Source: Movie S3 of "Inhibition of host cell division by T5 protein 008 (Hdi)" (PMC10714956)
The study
The authors express T5 gene 008 from an arabinose-inducible plasmid (pBAD33) in Escherichia coli, or infect the bacteria with T5, and film the cell division protein FtsZ, which assembles into the Z-ring at the division site.

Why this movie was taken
It belongs to a set of four comparing bacteria with wild-type FtsZ or the variant FtsZ-F268V (phenylalanine 268 changed to valine), each carrying empty pBAD33 or pBAD33 with gene 008. Here the cells are E. coli K-12 with FtsZ-F268V tagged with mNeon and carry the empty vector, so no phage protein is made. Green is mNeon-tagged FtsZ; the grey image shows the cell bodies. Single panel; live cells on an LB-agarose pad with arabinose, 100x objective. Images were taken every 1 min for 60 min; the printed clock reads 00:00 in both the first and last frames, so it may not be reliable. The scale bar is unlabelled; it is 5 µm in the matching figure.

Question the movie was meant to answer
How do the FtsZ signal, cell shape and cell number behave over time in cells with this FtsZ variant and the empty vector?

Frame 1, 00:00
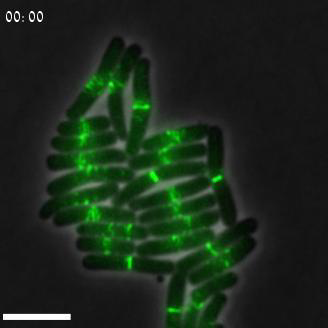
These E. coli cells are growing as a microcolony and most are assembling their division machinery at mid-cell. FtsZ, a tubulin-like GTPase, forms short treadmilling filaments beneath the inner membrane. In E. coli, FtsA and ZipA tether them there, while the Min system and nucleoid occlusion keep them away from the poles and unsegregated chromosomes. The filaments condense into a Z-ring, which recruits the enzymes that build the septum.

FtsZ-F268V-mNeon reports where the variant assembles. With empty pBAD33, arabinose induces no phage protein, so this movie tests whether the variant can support ring assembly, constriction and division by itself, giving the baseline for judging gene 008.

The cells are smooth rods, mostly about 4–6 µm long if the bar is 5 µm, with no long filaments. A few carry a tight FtsZ band across the short axis, as expected of a condensed Z-ring. Many others hold broader, patchy clusters around mid-cell, and one rod in the lower part of the pack shows two separate bands. The loose clusters are probably rings still condensing in younger cells, though the mutation or tag could also loosen filament bundling; one frame cannot separate these. The poles are largely free of clusters, so placement appears intact.

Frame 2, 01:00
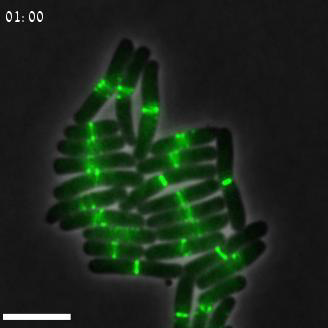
Over what is probably one minute, the FtsZ-F268V filaments rearrange while the cells themselves barely change: no rod divides or visibly lengthens. The loose assemblies remodel most. In two neighbouring rods at the centre of the pack, patchy clusters at mid-cell have drawn into narrower bands across the short axis, as expected if filaments are aligning and bundling into a ring. The rod that held two bands now shows only a diffuse central haze, so those were probably transient filament clusters rather than two established rings, although a small focus shift could add to the blur.

The already tight rings keep their place and width. This need not mean they are static: in wild-type E. coli, FtsZ subunits exchange within seconds and filaments treadmill at tens of nanometres per second, fast enough to reshape a loose cluster in a minute. The variant therefore appears dynamic and able to condense, which favours the immature-ring explanation, but one interval cannot exclude weakened bundling.

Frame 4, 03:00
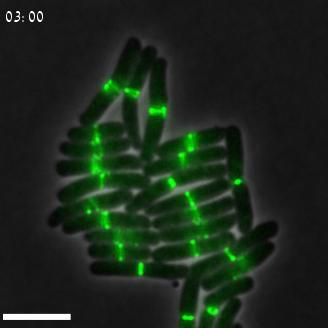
FtsZ-F268V is gathering into rings in several cells, so the variant can bundle as well as turn over. In the outermost rod at the upper right of the pack, a broad patch becomes a zigzag and then a compact band across mid-cell. The middle of the three rods at the top loses its scattered clusters and keeps one narrow band. Wild-type Z-rings also mature from loose or helix-like intermediates, with FtsZ-binding proteins such as ZapA helping to align the filaments.

Condensation is not one-way. The rod with the central haze briefly forms several parallel bands, then becomes diffuse again, supporting the idea of transient assemblies. It may be too early in its cell cycle for a stable ring.

At the right edge, the bright band at a visible waist shortens slightly towards a spot. This is probably ring constriction with septum synthesis, although the change is near the resolution limit. Rods lengthen a little, but none visibly separates.

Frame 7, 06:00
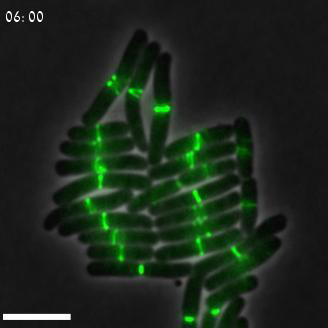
The FtsZ-F268V ring completes its working cycle in two cells: it closes down, disassembles and is replaced by assemblies in the daughters. At the right edge, the shrinking spot fades over about two minutes while the waist deepens into a clear boundary, confirming the earlier constriction reading. Faint bands then appear near the middle of both daughters, the lower one first. A rod in the central pack follows: its bright septal band is nearly gone by 06:00, and weak FtsZ signal appears in its right-hand daughter.

This speed suggests that released subunits are reused rather than newly made. In wild-type E. coli, FtsZ also leaves the septum before the daughters fully separate, so a lost ring does not prove that the envelope is sealed.

Elsewhere, scattered clusters on the left condense into a band, and the hazy rod forms narrow parallel bands, while the top-left rod's assembly breaks into dots. The variant thus supports constriction, but its younger assemblies remain changeable.

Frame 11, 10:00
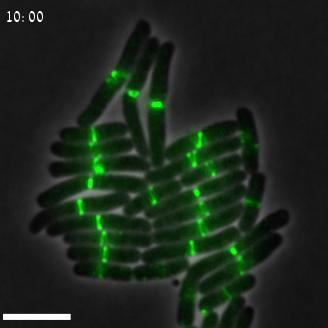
FtsZ-F268V division is now recurring across the colony, with each closing ring giving way to new assemblies in the daughters. In the long bottom rod, the septal band shrinks to a spot, fades by about 09:00 and leaves a clear boundary. Weak signal appears in the left daughter before the spot is gone and forms a faint band by 10:00, while the right daughter holds only dispersed patches. This overlap fits FtsZ leaving the closing septum and reassembling at the new mid-cell, probably guided by Min. At the lower right, one cell loses its septal signal, while its neighbour's ring shrinks to a small spot that remains.

In the central pair born around 06:00, the left daughter goes from haze to a patch to a two-dot band, as expected for a ring seen edge-on, within about three minutes. The right daughter gains a band too.

The third rod of the left stack takes another path: by about 08:00 its mid-cell clusters gather into a rounded, unusually bright mass nearly as wide as the cell, not a thin band. It may be looped or over-bundled filaments, but its fine structure is not resolved.

Rings in the right-hand rod of the top trio and in a rod of the central stack shorten, probably because constriction is starting. Rods keep lengthening and no filaments have formed.

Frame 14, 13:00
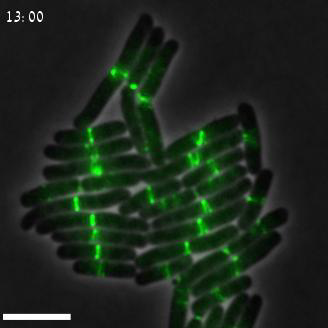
FtsZ-F268V rings close in another round of divisions, and the released protein is already building the next rings. In the fourth rod of the left stack and a rod in the central stack, the short septal band shrinks to a spot, then fades to almost nothing by 13:00, leaving a boundary. Scattered patches appear in the left daughter of each pair. The bottom-right daughter, which held only dispersed patches at 10:00, now has a mid-cell band, supporting the view that such patches are ring precursors.

In the top trio, the left rod's loose assembly condenses into two edge dots, as expected of a ring seen side-on, while the middle ring contracts to a spot. The right-hand rod bends at its septum as its ring weakens and diffuse signal rises in both halves. The narrowed septum probably acts as a hinge under pushing from growing neighbours, though the daughters may not yet be sealed apart.

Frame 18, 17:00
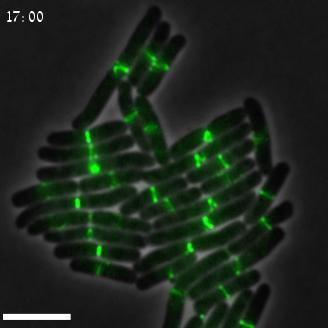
The FtsZ-F268V ring now hands over quickly from mother to daughters, with new rings appearing within about two minutes of the old one closing. In the middle and right rods of the top trio, the septal signal fades by 15:00, and all four daughters gather FtsZ near their middles. The upper pair forms clear bands by 17:00, while the lower right daughter passes through a patch and a dot first. The daughters now sit at an angle with rounded new poles, so the hinge seen earlier has probably become full separation.

In the sixth rod of the left stack, the ring shrinks to a spot, then leaves a faint trace as diffuse signal rises in both halves. Above it, the right daughter from the 13:00 division has a faint band, while its sister holds only a patch, so sisters need not assemble in step.

Patches in the central stack and lower right sharpen into bands, yet the outermost right rod stays loose throughout. Maturation time therefore varies, perhaps with cell-cycle stage or FtsZ level.

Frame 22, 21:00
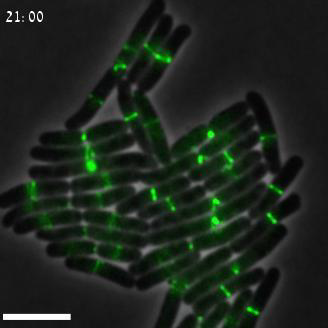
The FtsZ-F268V colony keeps dividing in overlapping rounds, and reassembly can start before the old ring has gone. In the fifth and eighth rods of the left stack, the rings shrink and fade over about three minutes, leaving boundaries, while faint FtsZ patches or bands gather in the daughters. In the seventh rod between them, the ring also dims to a trace by about 19:00, but no clear boundary follows. A rod low in the central stack has a septal spot that weakens as diffuse signal rises in the left half.

The long top-left rod, about 11 µm or more if the bar is 5 µm (its upper end reaches the edge of view), keeps its central ring yet builds one new band in each half. Its slow ring maturation probably delayed division while growth and chromosome segregation opened new sites. The upper band lies nearer the old septum than the half's middle, so placement may still be settling.

Late assemblies catch up: the lagging left daughter from the 13:00 division forms a clear band, brighter than its sister's, and the outermost right rod's haze condenses within the last minute. Its FtsZ can therefore bundle, although one frame cannot show that the band will last.

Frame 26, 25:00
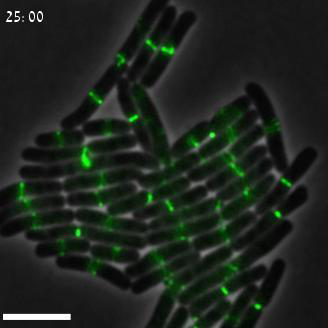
FtsZ-F268V now passes through a burst of near-simultaneous divisions. In two adjacent rods of the central stack, bright septal signals weaken from about 23:00 to faint remnants, while bands or spots gather in daughter halves. The first rod of the left stack loses its ring by 23:00, and both daughters form bands by 25:00. In the uppermost central rod, the ring has shrunk to a compact spot, and FtsZ collects on either side while the spot is still present. Daughter sites therefore probably compete for the shared pool before the septum is empty.

A fading septum can also recover. In the seventh rod of the left stack, the ring that had dimmed to a trace returns at 23:00, within one minute, as a compact mid-cell signal about three times brighter, and it remains at 25:00. FtsZ probably re-entered a partly built septum, though this thin rod may also have tilted back into focus.

The second and third rods of the left stack still hold the large bright FtsZ mass at mid-cell and have not divided; the third is now about 10–11 µm long. In the long top-left rod, the lower new band strengthens while the misplaced upper one dissolves, leaving a trace farther out, so poorly placed assemblies appear correctable. The outermost right rod loosens again into parallel bands, so its condensation at 21:00 was not yet stable.

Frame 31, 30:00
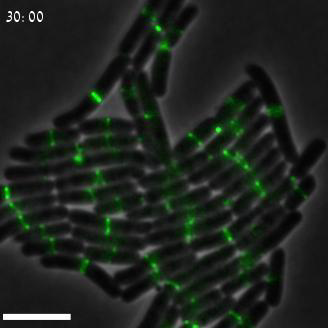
FtsZ-F268V keeps supplying a dense run of divisions, with old rings closing while the freed protein builds new ones. In the seventh rod of the left pack, the recovered septal spot collapses between 26:00 and 28:00, leaving a boundary and then FtsZ patches in the left daughter. At the lower right, two more spots fade by 27:00. One outer daughter builds a mid-cell band by about 29:00, while another pivots away, so the envelope there has probably sealed.

The long top-left rod finally loses its central ring and leaves a boundary, while its lower ring brightens, so the delay was recoverable. In the right rod of the top trio, the ring contracts as the cell bends sharply at the septum.

The large FtsZ mass is also shrinking: its part in the second left-stack rod dims by about 29:00, while in the third it contracts to a single ball. That rod is now about 11 µm long and still undivided, so much FtsZ at mid-cell does not ensure constriction.

The outermost right rod tightens its ring around 26:00, then broadens again, showing reversible condensation before commitment. The spot in the uppermost central rod keeps a steady brightness beside new bands, so it may be a slow remnant or small aggregate rather than a closing ring.

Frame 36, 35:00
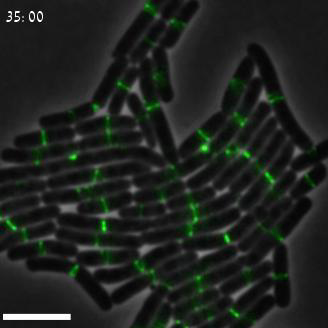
FtsZ-F268V carries several more divisions from ring to separated daughters, and the final parting comes fast. In the lower daughter of the long top-left rod, the bright ring contracts to a spot by 33:00 and leaves a faint trace at 35:00. The rod bends there, and a weak band appears in the left half, so its earlier delay is not inherited. In the right rod of the top trio, the septal spot fades by about 32:00; the daughters part, the upper with a new band, the lower with only patches.

Below the trio, a pair with no bright septal ring slips apart between 31:00 and 32:00, one daughter already carrying a band. FtsZ therefore had probably left before separation, as in wild type; growth pressure may then drive the abrupt slip.

The outermost right rod keeps its band at mid-cell, but the band still frays into strands and varies in width, so it has not clearly stabilized. The undivided third rod of the left stack passes about 12 µm, and its FtsZ ball shrinks to a small body.

In the central pack, the compact bright spot vanishes from the old septum and an equally bright one appears about 2 µm away between 31:00 and 32:00, while neighbouring bands stay in place. If it is the same body, it is mobile; an aggregate or small FtsZ-rich fragment then fits better than an active septum.

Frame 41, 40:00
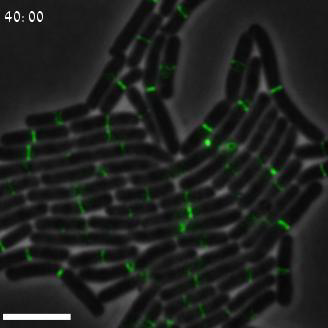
FtsZ-F268V keeps closing old rings while younger assemblies commit, and final closure is again the fast phase. In a lower rod of the left pack, a bright two-dot ring changes little until about 37:00, collapses to a spot by 38:00 and is gone at 40:00, leaving a boundary. In the rod beside it, a faint band disperses without a boundary, so that assembly had probably not stabilized. A lower central division yields a faint new band in its left daughter.

The third rod of the left stack behaves differently. The last of its FtsZ ball fades by 40:00 and weak bands appear in both halves, yet no boundary crosses this rod, now at least 13 µm long. Its central assembly has therefore dispersed without completing division, and the rod is becoming a filament.

Nearby patches condense into narrow bands, and the long outer rod at the upper right tightens its assembly into a sharp line that holds from about 38:00, its first stable ring. Haze in two upper daughters becomes bands by about 37:00–38:00, then loosens into parallel strands, reversible as before. In the right pack, one patch opens into a small loop, possibly a tilted ring.

The bright central spot persists, further favouring an aggregate or remnant.

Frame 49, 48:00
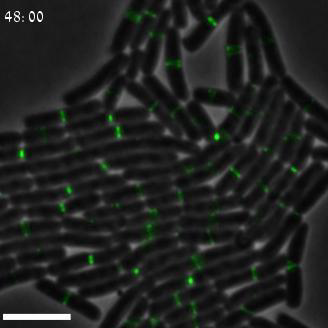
FtsZ-F268V now shows ring closure almost face-on. The small loop in the right pack shrinks to a spot by 43:00, dims by 44:00 and is then lost, supporting the tilted-ring reading: the whole ring contracts inward before it disassembles.

Side-on rings follow the same sequence. In the long outer rod at the upper right, the stabilized band shortens to a spot by about 44:00 and is gone by 46:00, leaving a bent boundary and faint signal in the daughters. That once-unsteady assembly was therefore competent to divide. In the rod beside the persistent bright spot, the ring fades around 45:00, and by 47:00 the daughters have swung apart, again with FtsZ leaving before an abrupt parting. The upper daughter holds loose bands by 48:00.

Two adjacent central rings fade after 43:00, and patches gather in both halves of each rod, while a left-pack patch condenses into a bright ring. The persistent spot outlasts its neighbour's division, further favouring an aggregate or remnant.

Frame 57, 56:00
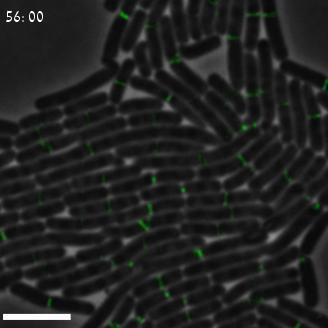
FtsZ-F268V completes a dense round of divisions on the left side of the colony, with late closure again fast. In the upper left pack, a bright ring shrinks to a spot by about 51:00 and is gone by 54:00; rings in neighbouring rods also vanish, leaving boundaries and faint bands or patches in several daughters. The released pool is probably reused there.

The long undivided rod of the left pack, now more than 14 µm, still shows no boundary. FtsZ gathers again near its middle, close to where the earlier ball had dispersed, so this site is being retried.

Younger assemblies mature meanwhile: patches in adjacent central rods sharpen into bands by 53:00–55:00, and a loose patch lower in the pack becomes a compact septal signal. In an upper rod on the right of the gap, parallel strands merge into one narrow band around 52:00–53:00. Across the gap, a tapered rod that already held a single bright band kinks sharply at that site by 55:00–56:00 while FtsZ remains, so the ring probably marks a weakened, constricting septum.

A short daughter beside the persistent spot swings abruptly alongside its neighbour by 49:00, still holding loose FtsZ. The spot survives this move at the cell ends, as expected of a remnant or aggregate. Its dimming at 52:00 and 56:00 matches dips across the whole field, so it is an imaging effect.

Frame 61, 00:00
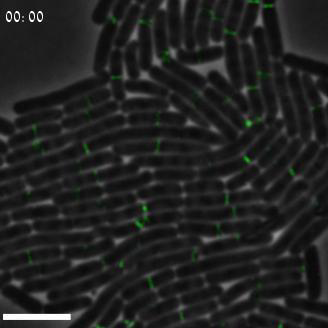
FtsZ-F268V ends the hour (the clock has wrapped after 59:00) still cycling between closure and reassembly. In the isolated rod at the lower left, the band shrinks, fades to a trace at 58:00–59:00 and is gone in the last frame; the daughters then meet at an angle, so the septum has probably sealed. A diagonal rod below the tapered one follows the same course, leaving a boundary, and two central septal spots vanish too.

Assembly continues alongside. In two rods of the upper left pack, faint patches broaden by 58:00 and condense into narrow bands by 60:00, while a loose band in the rod below disperses without a boundary. At the tapered rod's kink, FtsZ stays clustered, so that division remains unfinished. The undivided filament in the left pack, at least 15 µm long, now carries a narrow FtsZ band near its middle, so its division machinery is still assembling.

The persistent spot brightens and dims in step with the whole field, so this flicker comes from imaging. Without phage protein, this variant thus supports repeated division in most cells, with at least one rod filamenting; only the wild-type control can show whether its timing is normal.

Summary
FtsZ-F268V cycles between loose clusters, a mid-cell ring and reuse in the daughters, while the rods grow and divide. At 00:00 about 25 rods are at different stages, some with tight rings and many with patchy clusters; by 10:00 most patches have condensed into narrow bands. Rings then contract to a spot and fade, usually over two or three minutes, leaving a boundary (first by 06:00, then in overlapping rounds to 60:00). New bands form in the daughters within minutes, sometimes before the old ring is gone, suggesting that released subunits are reused. Daughters sometimes part abruptly after the signal has left (31:00–32:00, around 47:00), so envelope separation probably follows FtsZ departure, as known in wild type. The probably tilted ring closing at 43:00–44:00 suggests that the ring contracts inward. A minority fail or stall: one left-pack rod holds a large FtsZ mass from about 08:00, loses it by 40:00 and stays undivided. By 60:00 roughly 100 or more cells crowd the field, about two doublings, a plausible rate if the clock is right; the top-left rod grew from about 7.0 to 9.6 µm in 15 minutes, a doubling time near 33 minutes.

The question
The movie answers this clearly for this strain, within one hour and one colony. FtsZ-F268V forms mid-cell rings that constrict, disappear and re-form (00:00, 10:00, 21:00). Cells stay mainly smooth rods, and cell number in view rises about fourfold although some cells leave the field. A few rods lengthen before dividing (the top-left rod, about 11 µm at 21:00, if the bar is 5 µm), and at least one becomes a filament of 15 µm or more by the end, but widespread filamentation is absent. FtsZ signal falls steadily from the start, to about half by 25:00 and less than a tenth by the end. The matching wild-type movie fades similarly, so bleaching or dilution probably explains it, and late faint rings may be missed. In the companion movies, wild-type FtsZ with empty vector also divides repeatedly and also has a few long rods; with gene 008, wild-type cells have no visible rings by 20:00 and filament, while F268V cells still show rings to 60:00. Whether division timing is fully normal needs matched counts.

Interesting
Ring condensation is reversible. The outermost right rod tightened and loosened its assembly several times (21:00–37:00), held a sharp ring from about 38:00 and lost it in division by 46:00. In the left stack, one ring dimmed to a trace by 19:00, returned within a minute at 23:00 and closed by 28:00. Rings may hesitate before later proteins stabilize them. Broad patches and loops also occur with wild-type FtsZ-mNeon, so the tag or normal maturation may be enough to explain them. The behaviour is fairly certain, its cause is not; image ZapA and FtsN alongside.

Much FtsZ does not guarantee division. The third left-stack rod grew from about 6 µm to a filament while its bright mass rounded up and dispersed; FtsZ gathered again near its middle by the end. Over-bundled filaments are one guess. No boundary was detected, with moderate confidence in this crowded pack; a membrane dye would settle it.

A long rod can open several sites. At 21:00 the top-left rod held its central ring and a band in each half; the off-centre upper band dissolved by 25:00 while the lower one matured and divided. Placement may be corrected by Min or nucleoid position, though another change at this residue, F268C, makes FtsZ generally resistant to MinC and SulA [PMC3961180], so Min control may be altered here. Confidence is moderate; label MinD and DNA, and track band positions in a minC mutant.

One bright spot formed as a ring shrank near 21:00, and a compact spot remained in this area to the end. Between 31:00 and 32:00 it appeared to shift about 2 µm while nearby bands stayed in place, and later it survived cell movement at a junction of cell ends. It is probably an FtsZ aggregate or a small FtsZ-rich cell fragment rather than a stalled septum, but two separate bodies cannot be excluded. FRAP would test exchange, and a membrane dye would show what encloses it.

